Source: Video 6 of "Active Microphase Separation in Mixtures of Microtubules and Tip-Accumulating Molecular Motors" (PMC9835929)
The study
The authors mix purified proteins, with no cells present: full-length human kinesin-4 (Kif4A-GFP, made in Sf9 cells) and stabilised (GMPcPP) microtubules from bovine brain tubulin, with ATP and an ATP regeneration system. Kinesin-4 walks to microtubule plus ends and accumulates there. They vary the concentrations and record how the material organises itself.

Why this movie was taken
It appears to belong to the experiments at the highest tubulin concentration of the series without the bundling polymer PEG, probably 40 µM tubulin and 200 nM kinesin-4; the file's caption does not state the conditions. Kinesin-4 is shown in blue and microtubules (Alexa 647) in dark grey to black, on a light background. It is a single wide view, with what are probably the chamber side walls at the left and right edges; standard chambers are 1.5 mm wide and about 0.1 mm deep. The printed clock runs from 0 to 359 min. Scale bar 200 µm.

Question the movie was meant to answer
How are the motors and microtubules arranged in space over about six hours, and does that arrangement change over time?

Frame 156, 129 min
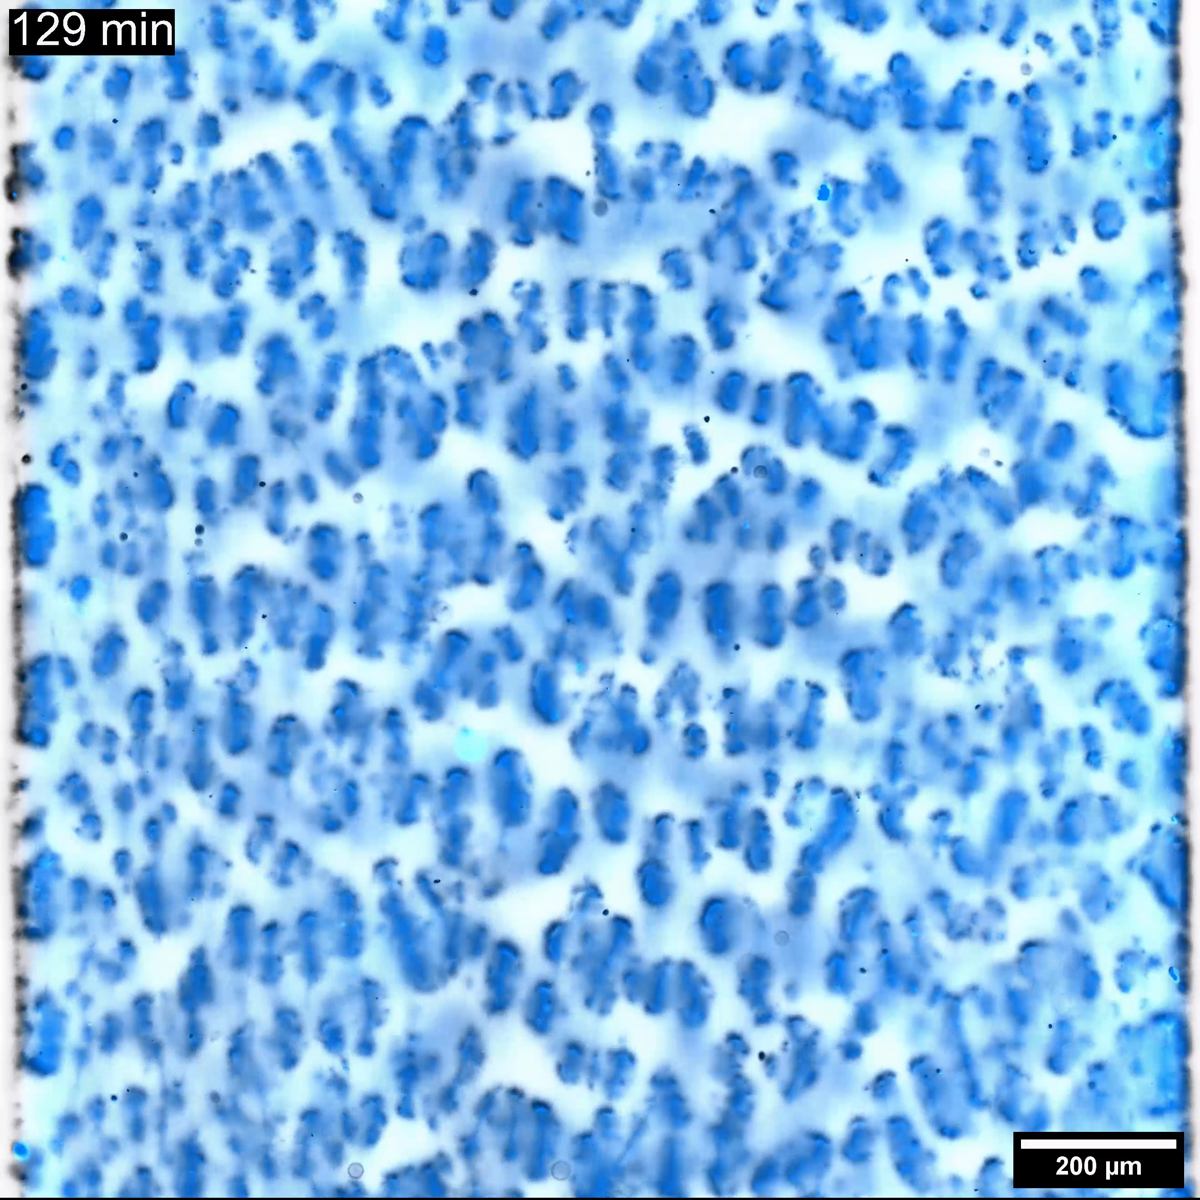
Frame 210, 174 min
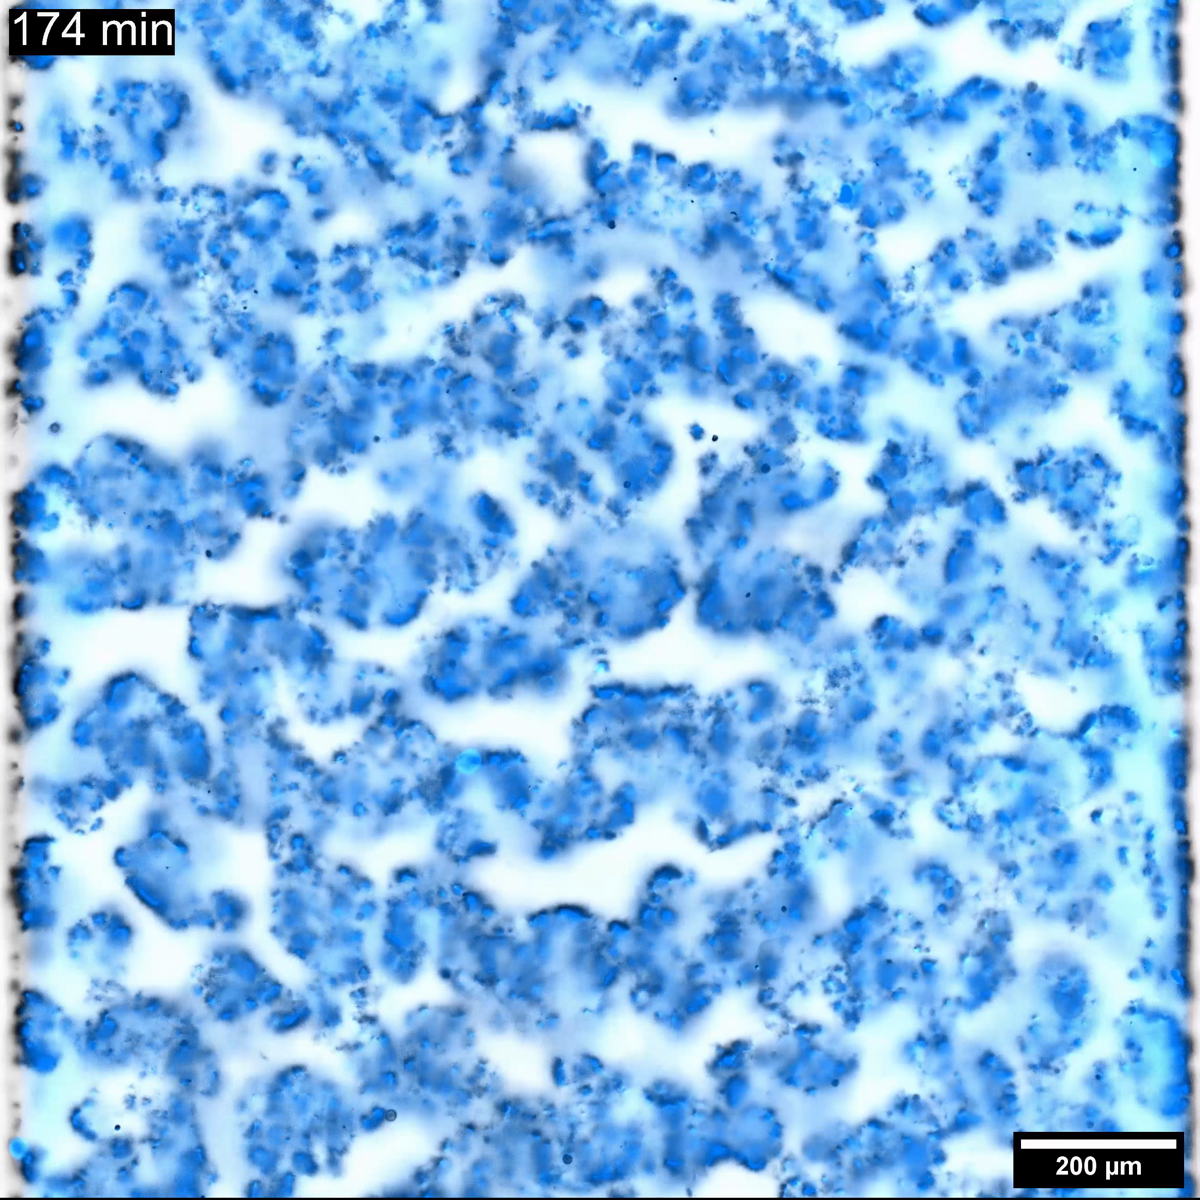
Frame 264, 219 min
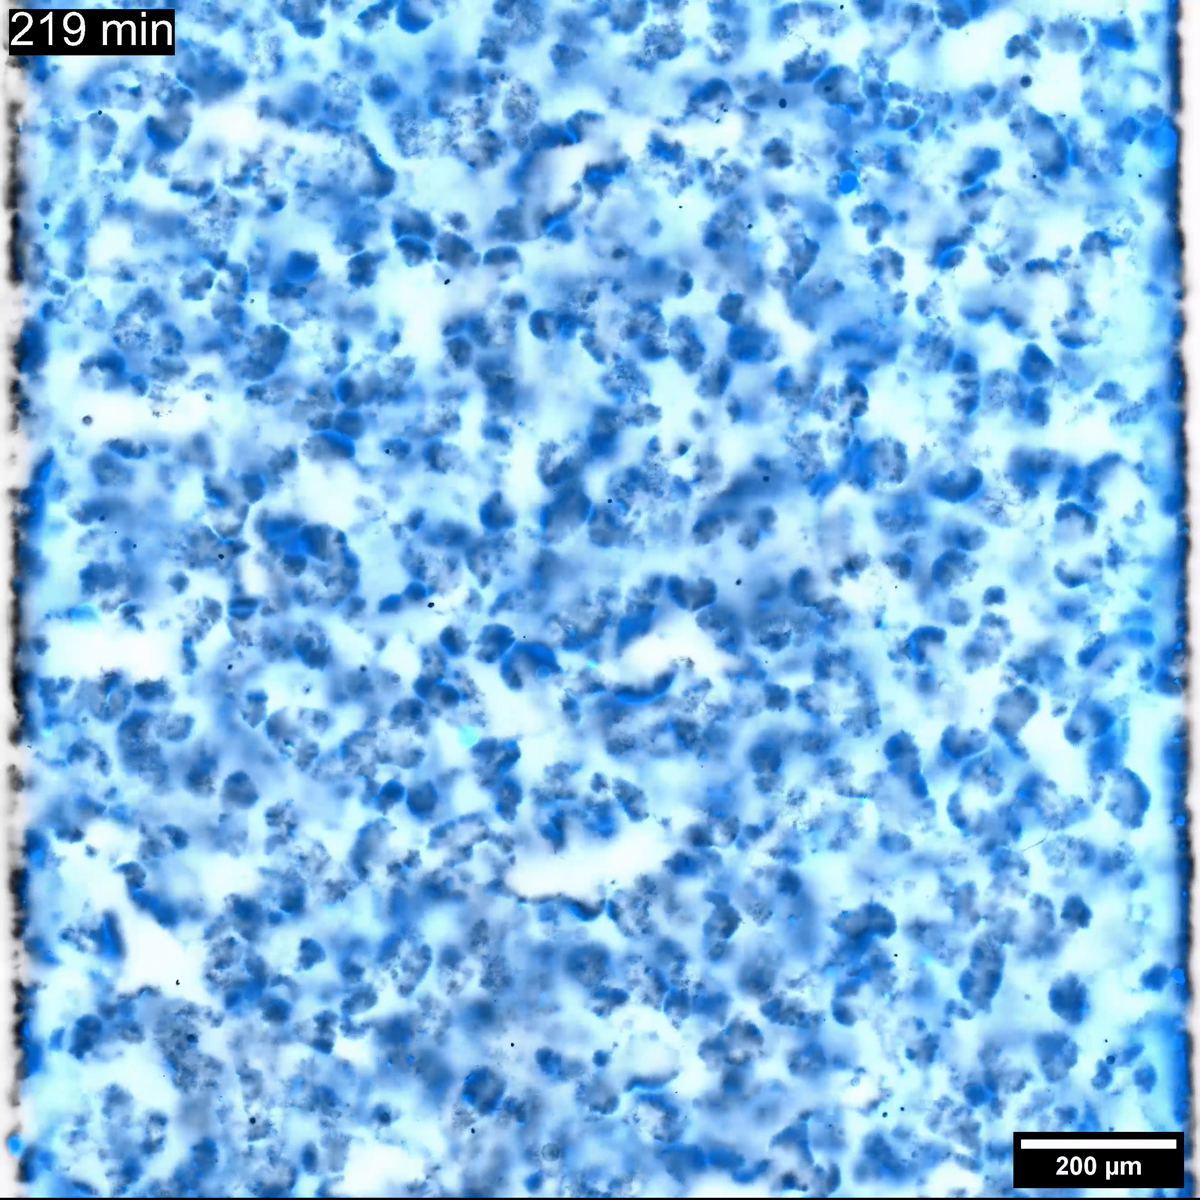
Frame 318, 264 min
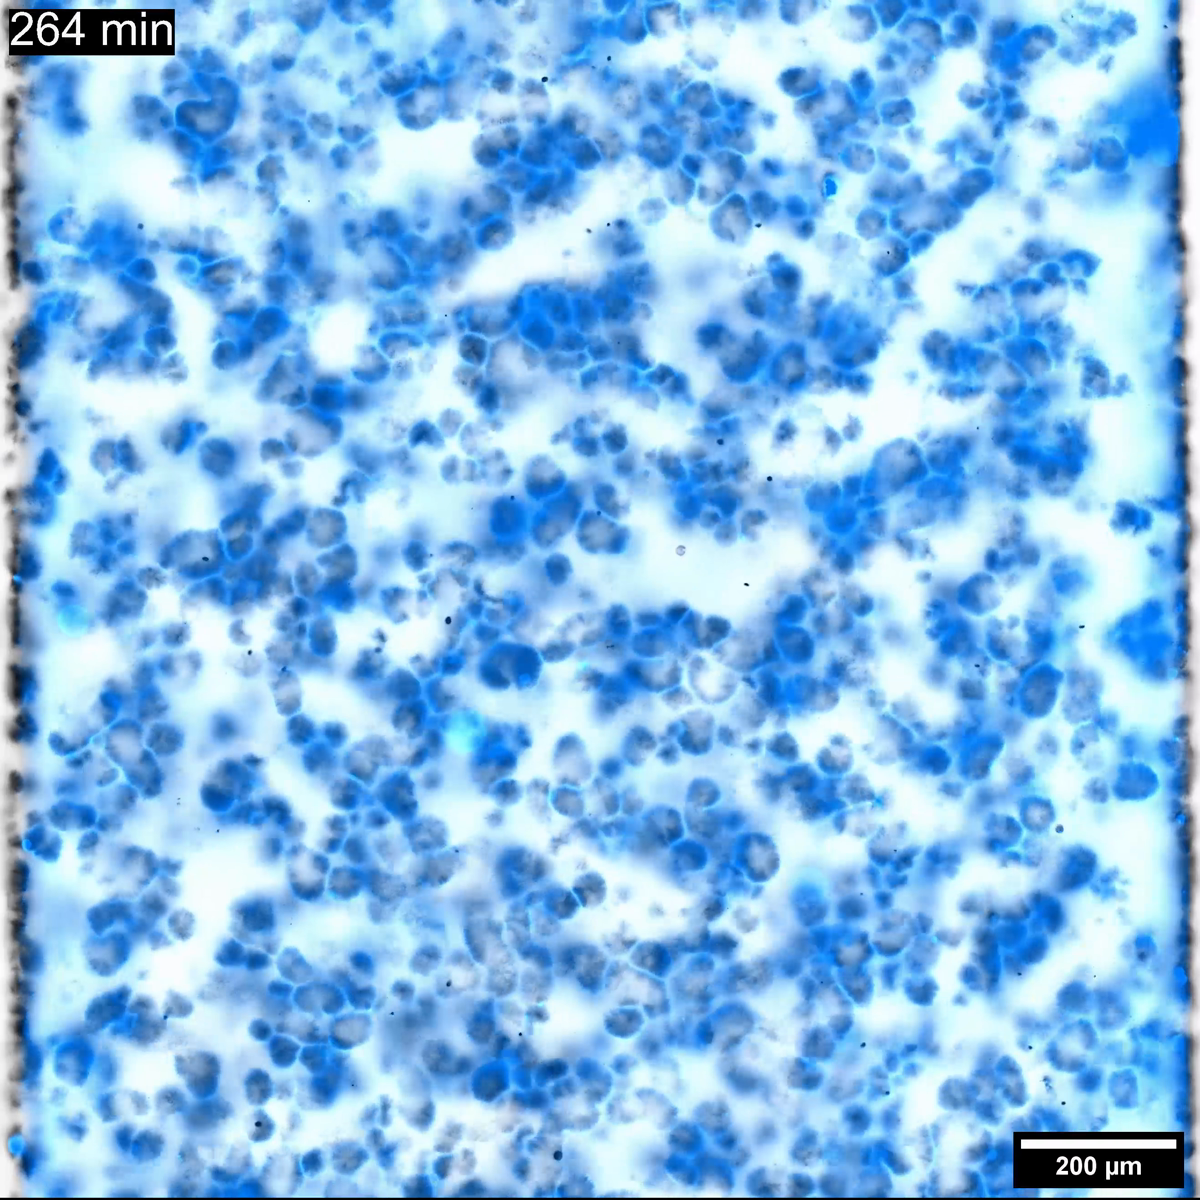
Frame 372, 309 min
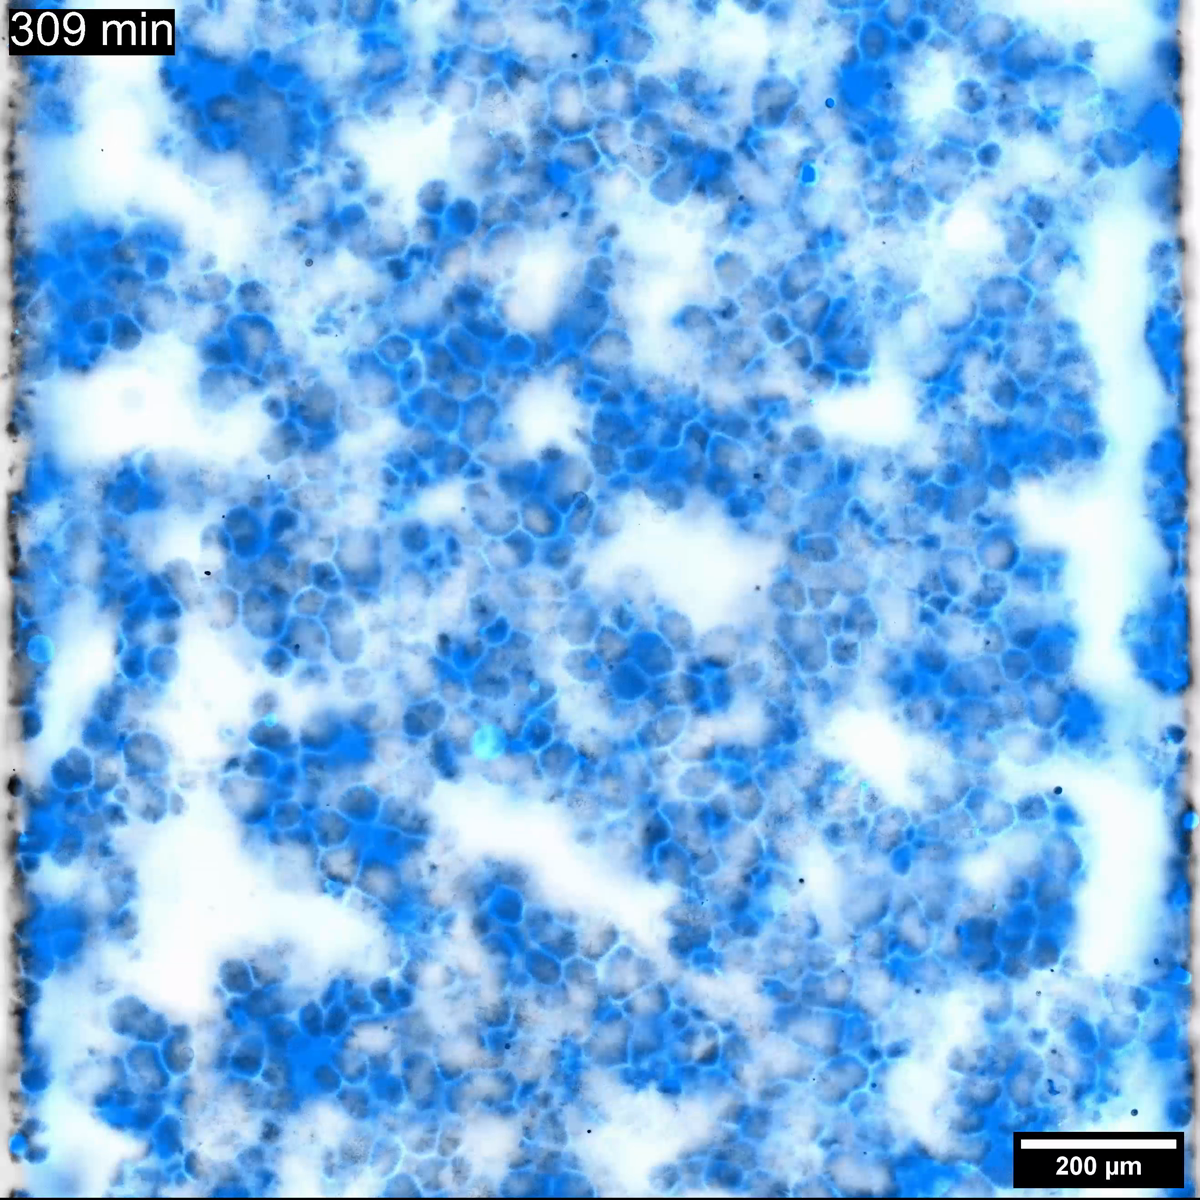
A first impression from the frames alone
The layering of motors and microtubules turns inside out during the cluster-to-foam transition. Seen: up to about 174 min clusters carry dense microtubule rims facing the voids with kinesin-4 deeper inside. By 236-264 min rounded compartments have microtubule-rich interiors and microtubule-poor, motor-containing outlines that meet as shared walls. Between these states the rims fade, granules spread and clusters lose their outlines. Established: kinesin-4 accumulates at plus ends, so sheets of gathered plus ends are plausible. Inference: either motor-lined layers fold and tear so that their filaments become enclosed, or clusters disassemble and filaments re-sort around new plus-end surfaces. The frames do not distinguish these routes, and the route between a contracted aster-like state and a foam is the least explained step in the movie.

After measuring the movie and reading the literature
Motor-backed sheets fold to become foam walls
Early clusters show filaments outside and motors behind, later foam cells show motors outside and filaments within, and in 3 of 10 edges followed the sheet kept its own layer order while it bent into or joined a foam cell, as the authors' folding and zippering account predicts.

What could not be tested comes first: the movie has no depth or polarity information, 7 of 10 rims could not be followed, and no count of foam cells by origin was possible.

The change itself is real. Early clusters carry a dark microtubule rim toward the voids with kinesin-4 behind it. Later the material consists of rounded, microtubule-rich cells separated by motor-rich, microtubule-poor walls, measurable field-wide by frame 318. At void edges the order turns over: among the sharpest edges, motor lies void-side of microtubules on 17% of rays at frame 185 and 93% at frame 284. I had suspected haze, but sharp edges made the effect stronger. It is not uniform: where a distinct motor peak exists, that peak is still deeper than the microtubule peak on 54-75% of rays from frame 284 on. All values are display-colour proxies.

How it happens is visible only in a few places. Of ten rims picked automatically, three kept motor behind microtubules as they could be followed. Rim A began nearly flat and curled into a foam cell, its fitted radius falling from about 330 to 28 micrometres, although its order contrast became weak as it closed. Rim B kept a dome while its flank sank into a cup, with a bright shared wall beside it. Rim C kept its order, but its bending was not measured and its wall had no clear onset. In these rims the sheet keeps its own layering while its geometry turns inside out. That this accounts for most of the chamber is inference, about 65%; local re-sorting, about 25%, fits the fading rims and the granular patches that hollow out.

Independent data favour folding. Video 4, at 10 micromolar tubulin, shows motor-backed surfaces sinking into microtubule-lined cavities in confocal slices. Video 5 stops too early and Video 7 cannot test it.

The source paper already gives this account: kinesin monolayers with outward microtubules, inverted asters, crumpling monolayers that zip at their kinesin faces, and foam cells bordered by bilayers (Figs. 4-7 and 9). Fig. 6e shows zippering at 40 micromolar from 210 to 270 min. The first reader's observation therefore stands, and its folding route is favoured over re-sorting but not proven chamber-wide. What remains is a small addition: following single rims, and timing the turnover. The paper itself leaves foam development to future work.

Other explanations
1. Disassembly and re-sorting around new plus-end surfaces as the main route, about 25%. For: rims fade field-wide, 7 of 10 rims were ambiguous, granular patches near x700,y690 round up and hollow, and rim A's order contrast collapses as it closes. Against: 3 continuous rims; face-on cavities look like granular patches (Video 4, Fig. 4e).
2. Same surface at another depth or focus haze, about 5%. Against: the reversal is stronger on sharp edges (0.17 to 0.93), and confocal figures show both states. For: widefield haze is plain and the peak-order test is mixed.
3. Compartments already present at 130-170 min, under 5%. Against: MT-poor lines are then motor-poor; Fig. 6b interior lacks walls at 140 min. For: an MT/gap/MT pattern already occurs in 10 of 17 rows of rim C at frame 240.
4. Encoding, saturation or bleaching, under 2%: stable medians; a few single repeated frames.

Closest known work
PMC9835929 (source, opened): same envelope, cavities, zippering and foam. Left over: following single rims through the step in the widefield movie, and timing the reversal at void edges. PMC10014072 (opened, passages only): asters and radial profiles; no enveloping sheets or foam in the passages read. PMC12516129 (abstract only): egg-extract asters with plus ends at the centre; no motor-sheet foam in the abstract. Six searches returned no other microtubule-motor foam.

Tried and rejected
Whole-field signed curvature: fraction positive fell 0.38 to 0.21 (frames 172-340) but was already 0.23 at frame 124 and negative in Video 4 before cavities, so blobs dominate and it is not used. "K higher inside than void-side" on 80-98% of rays is uninformative because voids hold almost no motor. My first view, that order at void edges never reverses and the lag is haze, was rejected by the sharp-edge test. Rim C's wall cannot be dated: MT/gap/MT rows were 10 of 17 at frame 240 and 11-17 of 17 later, with no clear onset. Rim B dome-window fits after frame 266 are poor and unused.

